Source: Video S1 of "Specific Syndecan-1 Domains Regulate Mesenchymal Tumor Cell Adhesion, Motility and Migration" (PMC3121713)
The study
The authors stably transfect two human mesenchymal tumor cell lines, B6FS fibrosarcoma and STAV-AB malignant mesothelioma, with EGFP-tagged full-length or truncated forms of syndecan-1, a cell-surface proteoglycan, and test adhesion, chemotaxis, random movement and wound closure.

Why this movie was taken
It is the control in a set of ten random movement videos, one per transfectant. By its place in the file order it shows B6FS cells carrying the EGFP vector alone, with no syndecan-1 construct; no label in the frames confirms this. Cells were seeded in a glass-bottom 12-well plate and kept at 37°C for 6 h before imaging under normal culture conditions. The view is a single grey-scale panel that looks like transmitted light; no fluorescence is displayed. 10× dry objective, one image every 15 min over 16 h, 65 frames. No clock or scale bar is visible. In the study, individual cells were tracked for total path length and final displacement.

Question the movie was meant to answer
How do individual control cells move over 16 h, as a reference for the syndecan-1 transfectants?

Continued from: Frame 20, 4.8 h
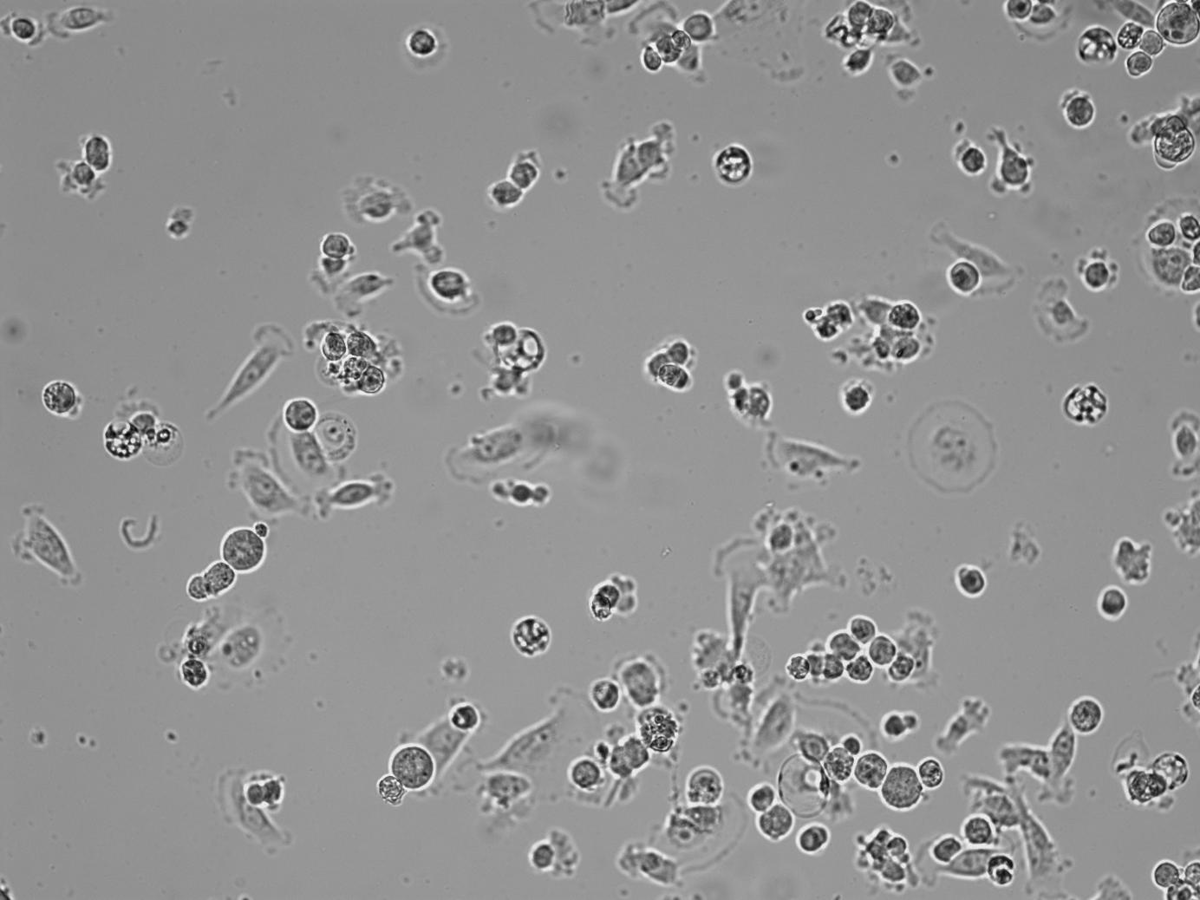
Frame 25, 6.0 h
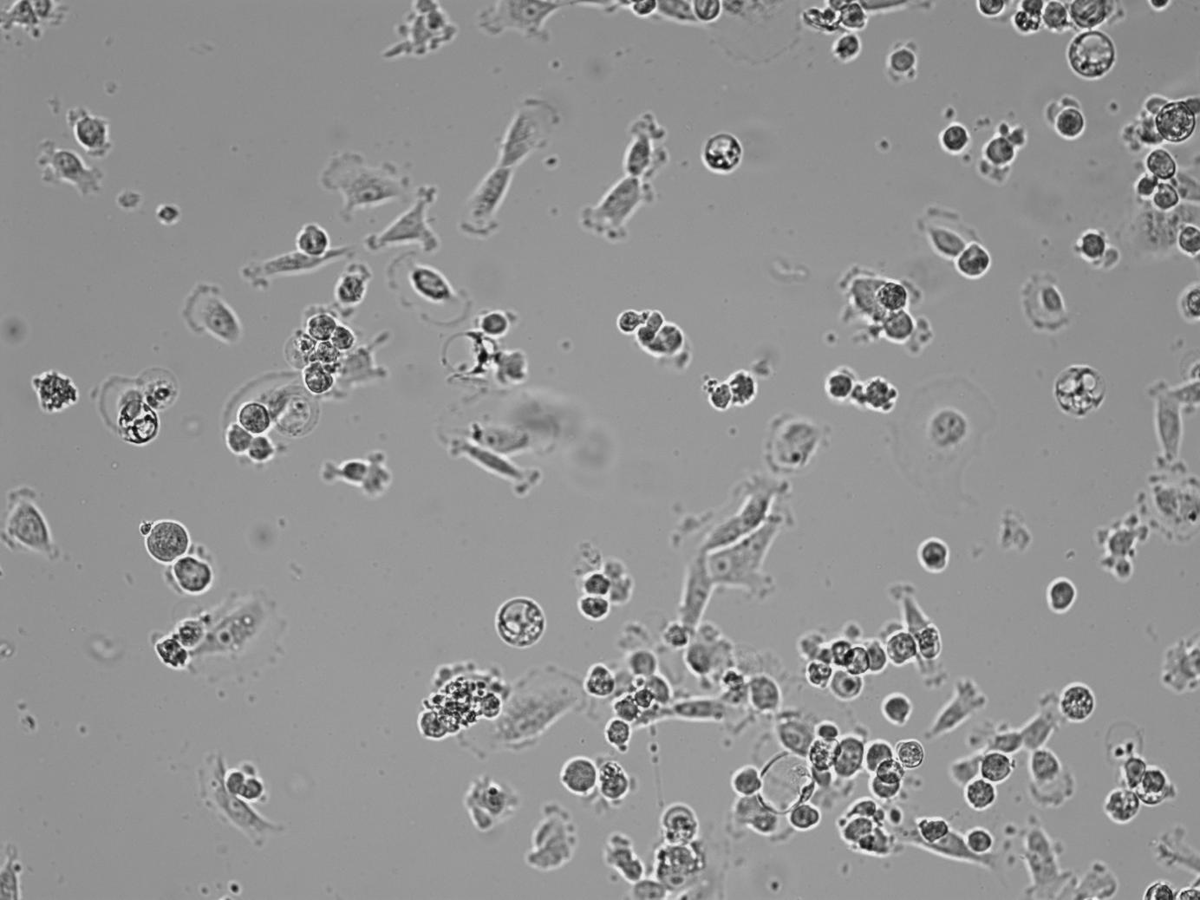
Division is now followed by migration-like spreading. In the upper field, the two daughters of the 4.5 h division flatten by 5.0 h, then elongate end to end with opposing fronts and a narrow waist by 6.0 h, as daughters crawling apart would while still joined. In the left flat group, one cell is flat at 5.0 h, a sphere at 5.2 h and two equal bodies at 5.8 h, a second mitosis with a round phase of about half an hour.

Translocation remains selective. The left spindle draws in its tail, swings its broad front to a new side and advances its nucleus a little over one round-cell diameter, less than half its stretched length, so its rear adhesions must release. The long cell below centre stays tethered at its rear while its neighbours elongate alongside it. The wedge right of centre loses its tail by 5.0 h and becomes nearly symmetric, whereas the isolated disc thins outward around a compact centre.

The lower-left cell that had been a large sphere since 3.5 h never divides and becomes a berry-like mass at 5.8 h. It probably died, perhaps after a failed mitosis, although violent blebbing could look similar.

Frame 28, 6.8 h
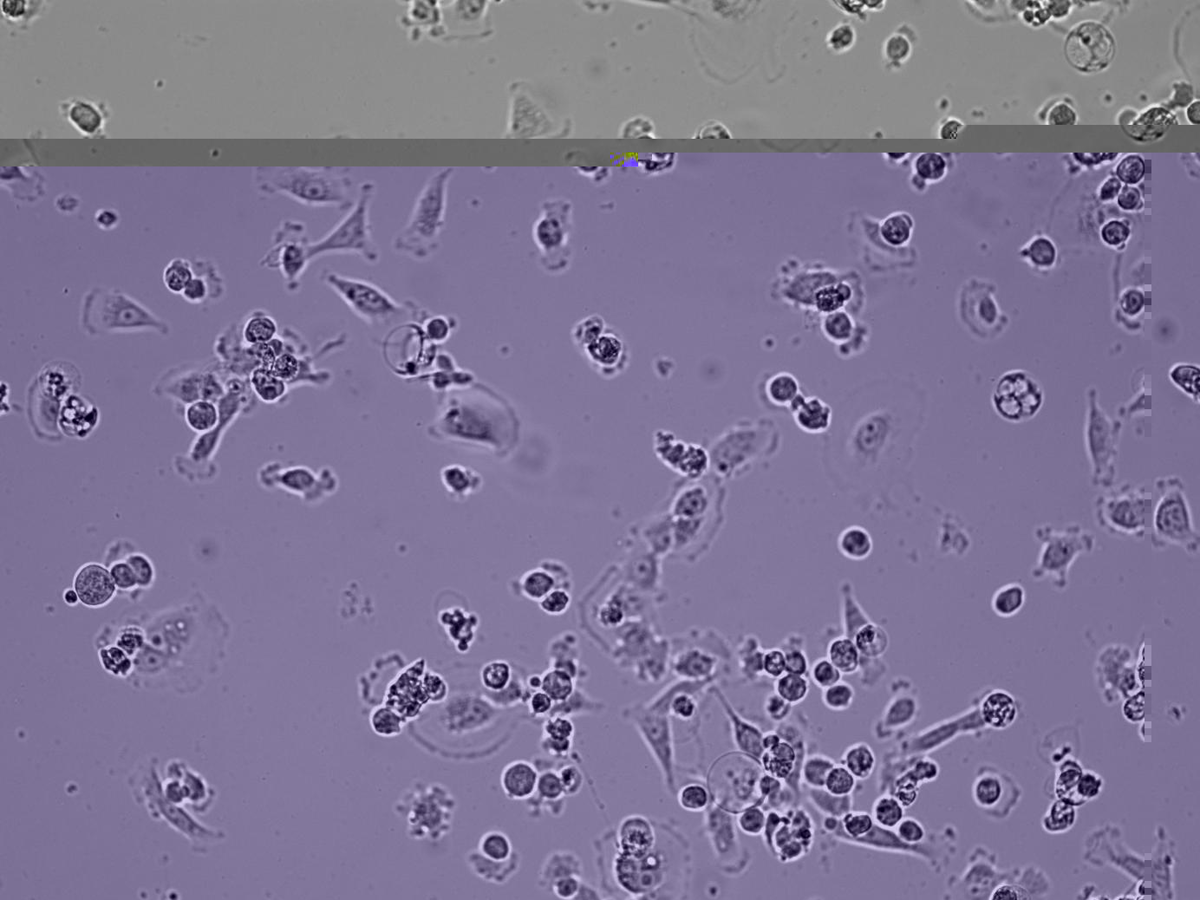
Several anchored cells now convert spread or round shapes into directional ones. Below the upper-left clump, one daughter of the 5.8 h division puts out a short stalk at 6.2 h, a fan-like front at 6.5 h and a drawn-out body by 6.8 h, so a cell can repolarize within about an hour of cytokinesis. A nearby cell trades its wide lamella for a tapered spindle. Below centre, the tethered chain loses its thin tail by 6.5 h and becomes broad cells with fresh lamellae, so its rear probably released.

Anchorage still fails elsewhere: the spindle bearing a round cell is compact by 6.2 h, and another rounds between 6.5 and 6.8 h. Beside the large round cell at left, two small bodies that overlapped as one oval at 6.2 h lie side by side at 6.5 h; they were already paired before, so this is rearrangement rather than division.

The vacuolated sphere in the lower left-centre crumples and shrinks to a dark cluster by 6.5 h, probably death, and the berry-like mass turns angular, also favouring death.

The 6.8 h frame is corrupted and displaced, so its common shift is not migration.

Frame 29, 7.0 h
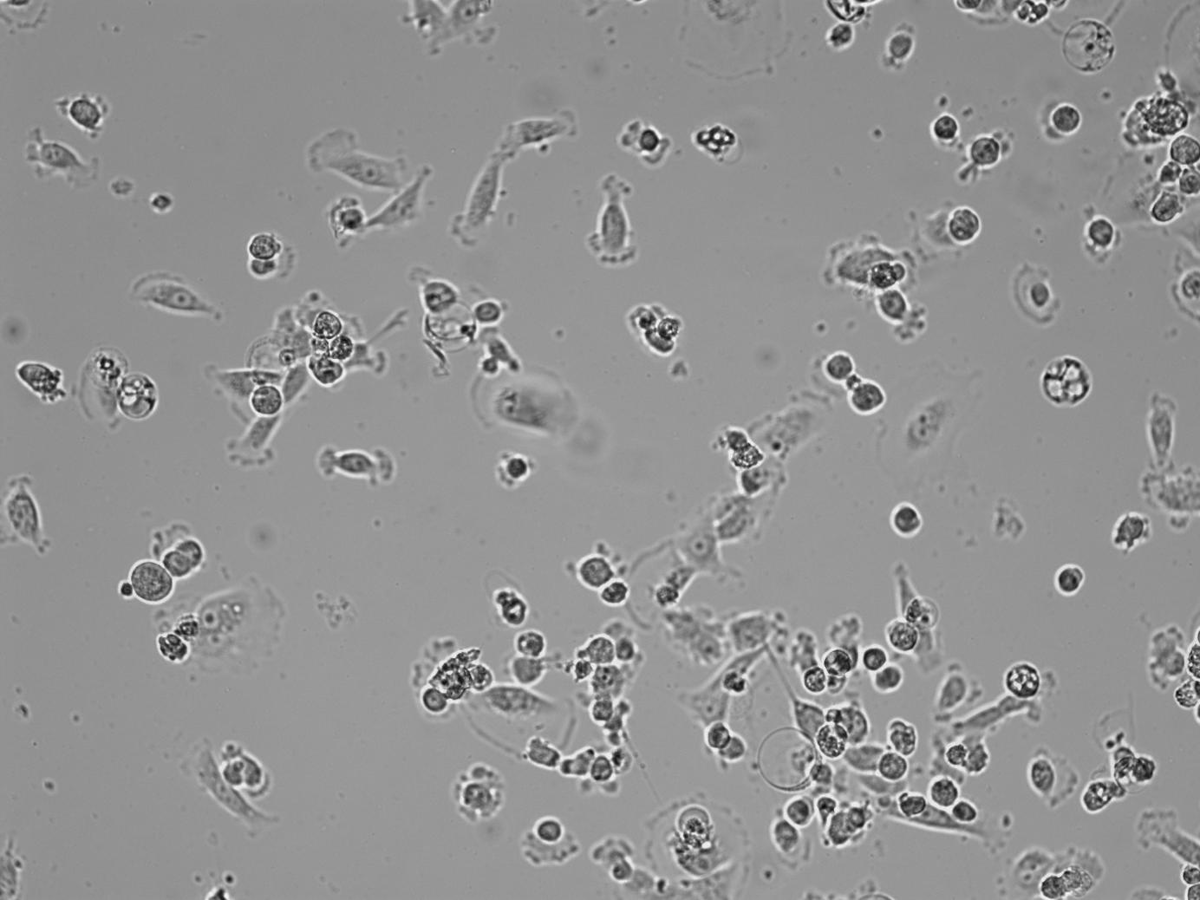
Contraction and protrusion are still competing, and their balance differs from cell to cell. Beside the upper-left clump, the spindle next to the thin-walled sphere pulls into a rounded body near its inner end, keeping only a small lamella at the opposite end. At right, a flat, star-shaped cell becomes compact and blebby over the same 15 minutes. Both probably released adhesions under actomyosin tension, though mitotic entry could also round them.

In the upper field, a thick cell flattens and lengthens between opposed lamellae, and a triangular neighbour loses one corner and narrows into a spindle. The isolated bipolar cell below the clump holds broad fronts at both ends and barely advances, as expected when opposing traction balances. A fan-shaped front widens at the clump's lower edge, so protrusion there adds area before the body follows.

The whole field shifts back from the corrupted frame; that common displacement is not migration.

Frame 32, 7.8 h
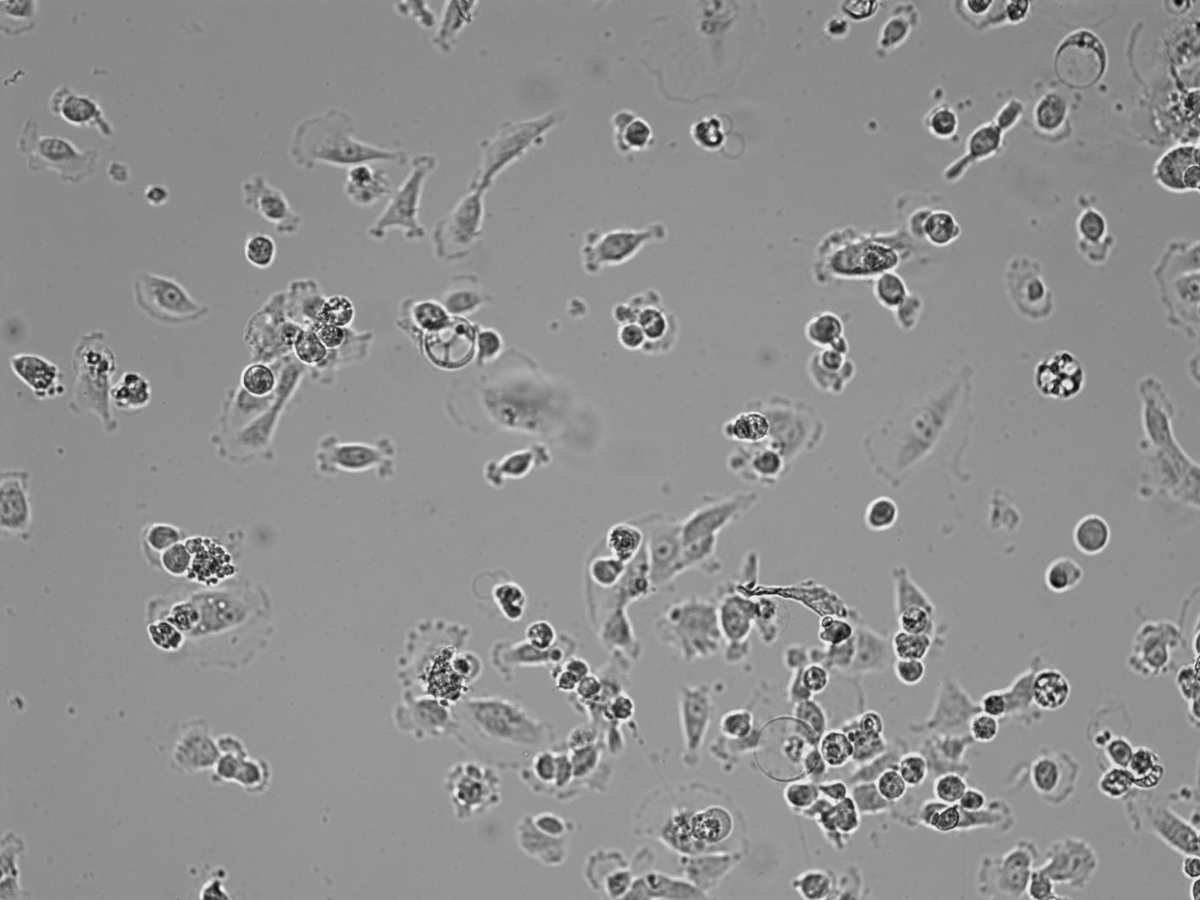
Cells continue to rebuild their polarity, sometimes along a new axis. The bipolar cell in the upper middle field pulls in by 7.2 h, puts out several corners by 7.5 h, then stretches nearly perpendicular to its old axis by 7.8 h. Probably its old adhesions released before new protrusions won, so it reorients with little net travel. At upper right, a round cell extends one stalk, then an opposite one, leaving its body between them.

Release also frees cells. Below centre, a triangular cell loses its long tether by 7.5 h and stands alone, while the lower-left spindle recoils and partly respreads. In the upper-left pair, a spreading cell separates from its round partner.

The star-shaped cell that rounded at right becomes smooth and stays so, which favours mitotic entry, though no division is visible. In the left clump, the outsized sphere that had rounded by 1.5 h and never divided roughens at 7.5 h and becomes a berry-like cluster by 7.8 h. That probably marks apoptotic blebbing, and about six hours of rounding without daughters argues against an ordinary mitosis.

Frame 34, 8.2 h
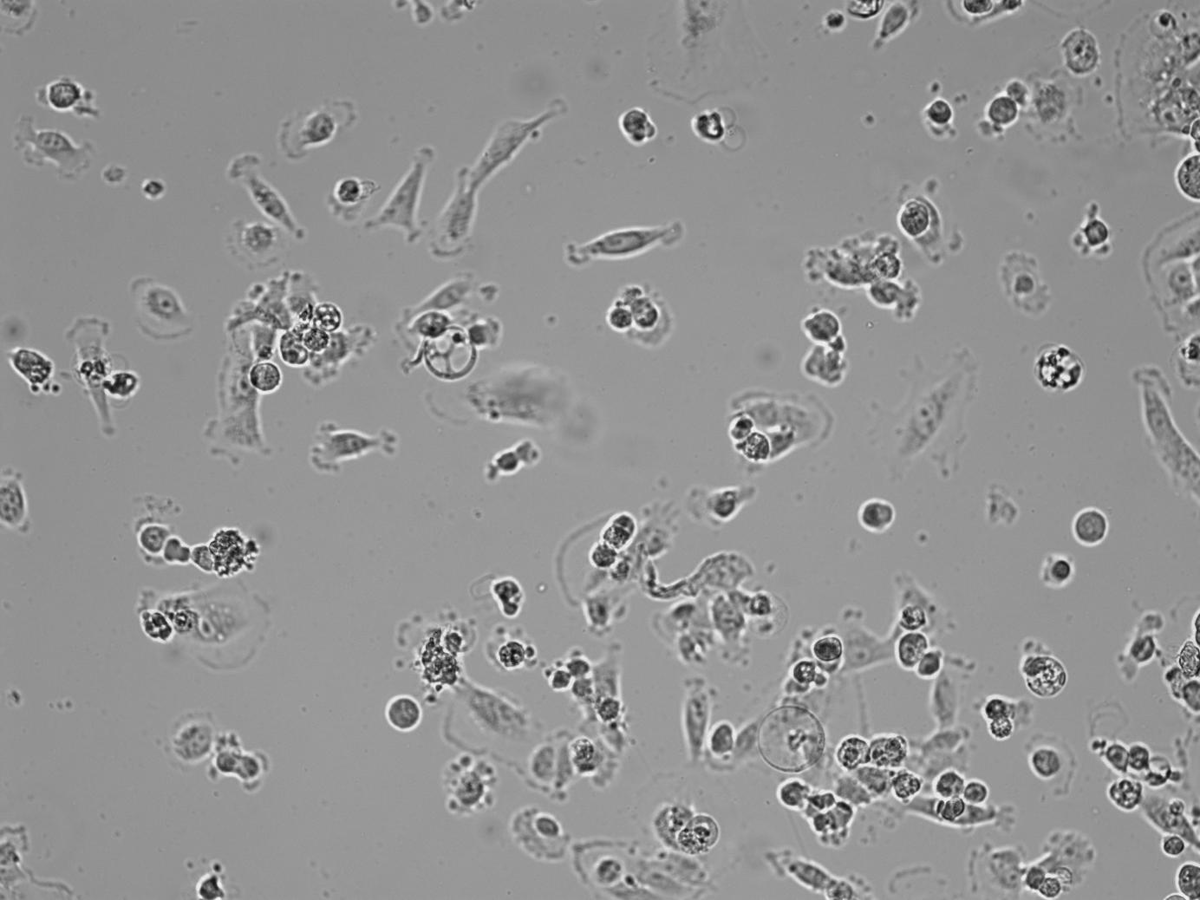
Anchored cells keep trading shape for position, and collapse is often faster than extension. The reoriented cell in the upper middle stretches steadily into a slender spindle with a small lamella at each end, while its body barely travels, so traction at both ends is probably near balance. At upper right, by contrast, the two-stalked cell holds its shape until 8.0 h and is compact by 8.2 h, as adhesion release under actomyosin tension would produce. The broad cell at upper left loses its long tail in those same 15 minutes, while the small round cell nearby flattens into a disc.

Beside the dying granular mass, a drawn-out cell becomes a smooth sphere by 8.2 h, a candidate for mitotic entry. The thick cell in the right upper field pulls its long processes back into rounded blebs by 8.2 h while its body stays whole, which fits contraction better than death. The dark, angular remnant slides toward the central clump, probably passively, and should not be tracked.

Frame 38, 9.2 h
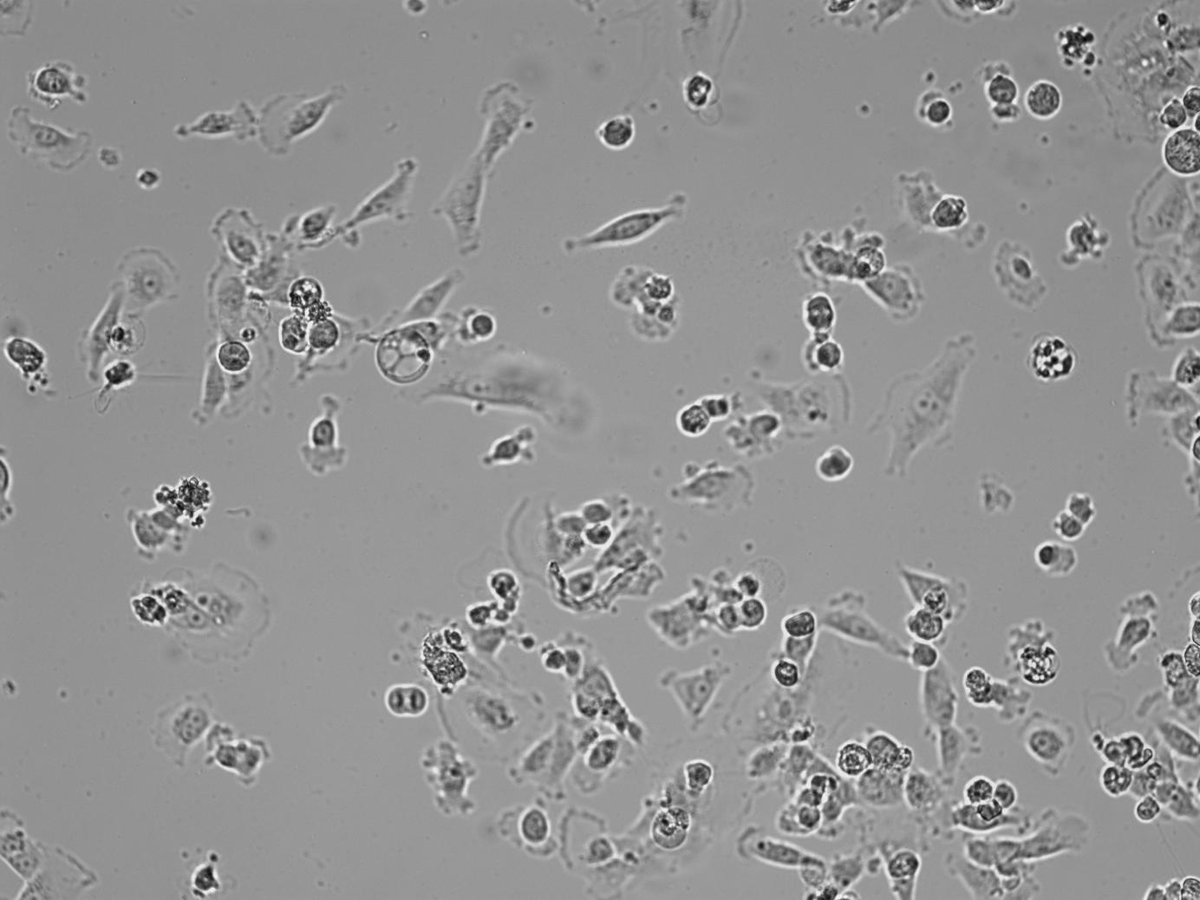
Division now accounts for one of the cells that rounded earlier, and perhaps a second. The smooth sphere beside the dying granular mass stays single until 9.0 h and is a tight pair of equal round bodies by 9.2 h, as expected of cytokinesis about an hour after rounding. The smooth cell at right, formerly star-shaped, stays a sphere for about an hour and a half, then is a chain of about four unequal lobes at 9.0 h and two lumpy bodies at 9.2 h. Daughters with strong polar blebs would look like this, but fragmentation could too.

Interphase cells keep collapsing to choose a new axis. The upper-left spindle shifts and compacts by 8.8 h, then stretches across its old axis to meet a neighbour. The bipolar cell below the upper-left clump rounds by 8.5 h and re-extends similarly. The slender upper-middle spindle stays balanced.

The dark strand bridging two central clumps recoils into one after 9.0 h, so attached cells had probably been holding it taut. The large thin-walled sphere vanishes between 8.8 and 9.0 h, probably a dead cell's swollen membrane rupturing, while a round cell at upper right becomes berry-like, probably apoptotic.

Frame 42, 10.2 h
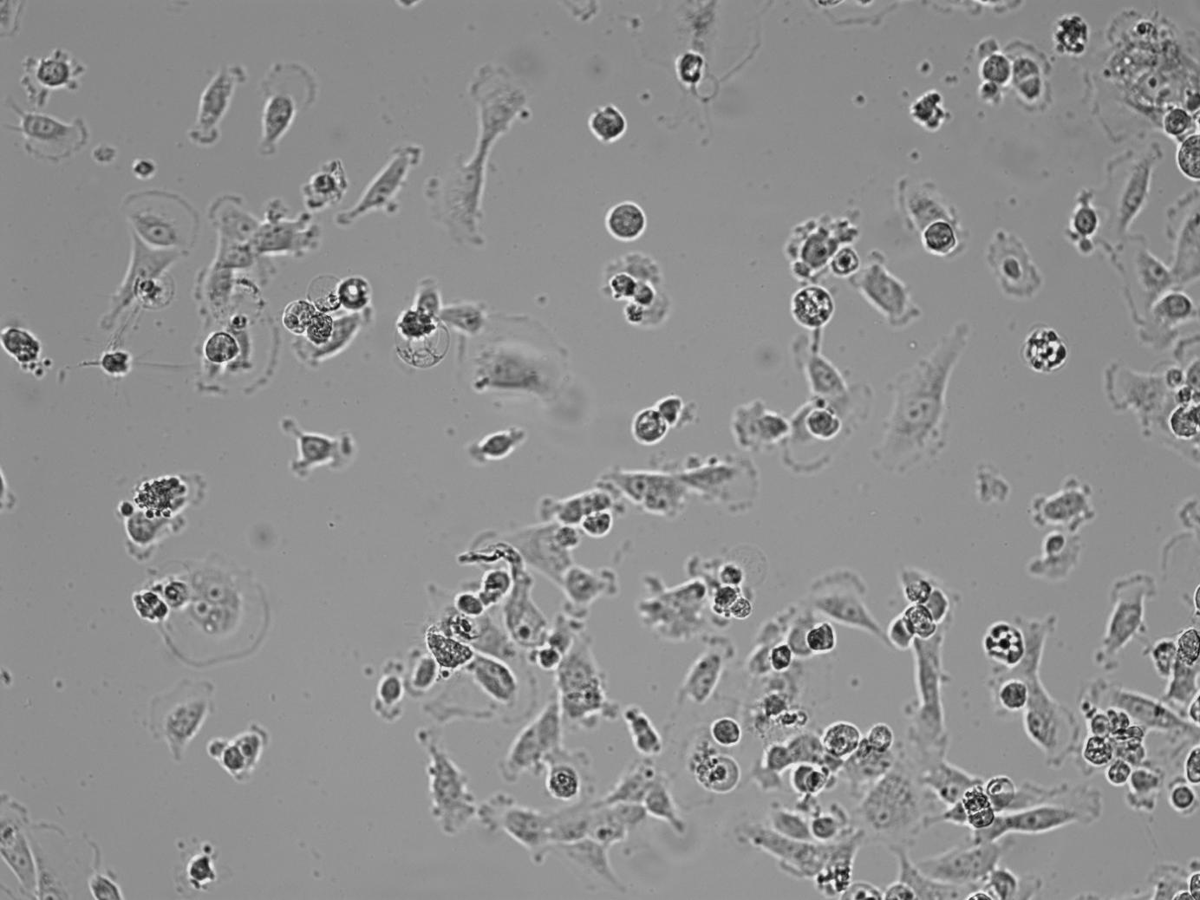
A probable mitotic entry interrupts migration: the slender upper-middle spindle shortens by 9.5 h, compacts by 9.8 h and becomes a smooth sphere by 10.0 h. It draws in both ends and rounds almost in place, which fits controlled adhesion loss and cortical stiffening better than a one-sided recoil, though only division would prove it. The mottled round body that appears over the lower-centre group at 10.0 h is different: the two flat cells there stay spread, so it probably rolled in. The tight pair beside the dying granular mass separates into two small, flattening bodies, consistent with daughters re-forming adhesions.

The two upper-left cells that met end to end turn nearly perpendicular by 9.5 h and stand apart, a response resembling contact inhibition of locomotion.

The central clump opens as its cells spread and link into a chain with a flat neighbour. Its dark strand is stretched at 9.5 h and crumpled by 9.8 h, so it is probably dead material pulled by attached cells. The thin-walled vacuolated sphere beside the upper-left clump keeps its outline, while a dark lumpy body appears against its rim at 10.0 h, either a round cell landing there or an attached cell contracting.

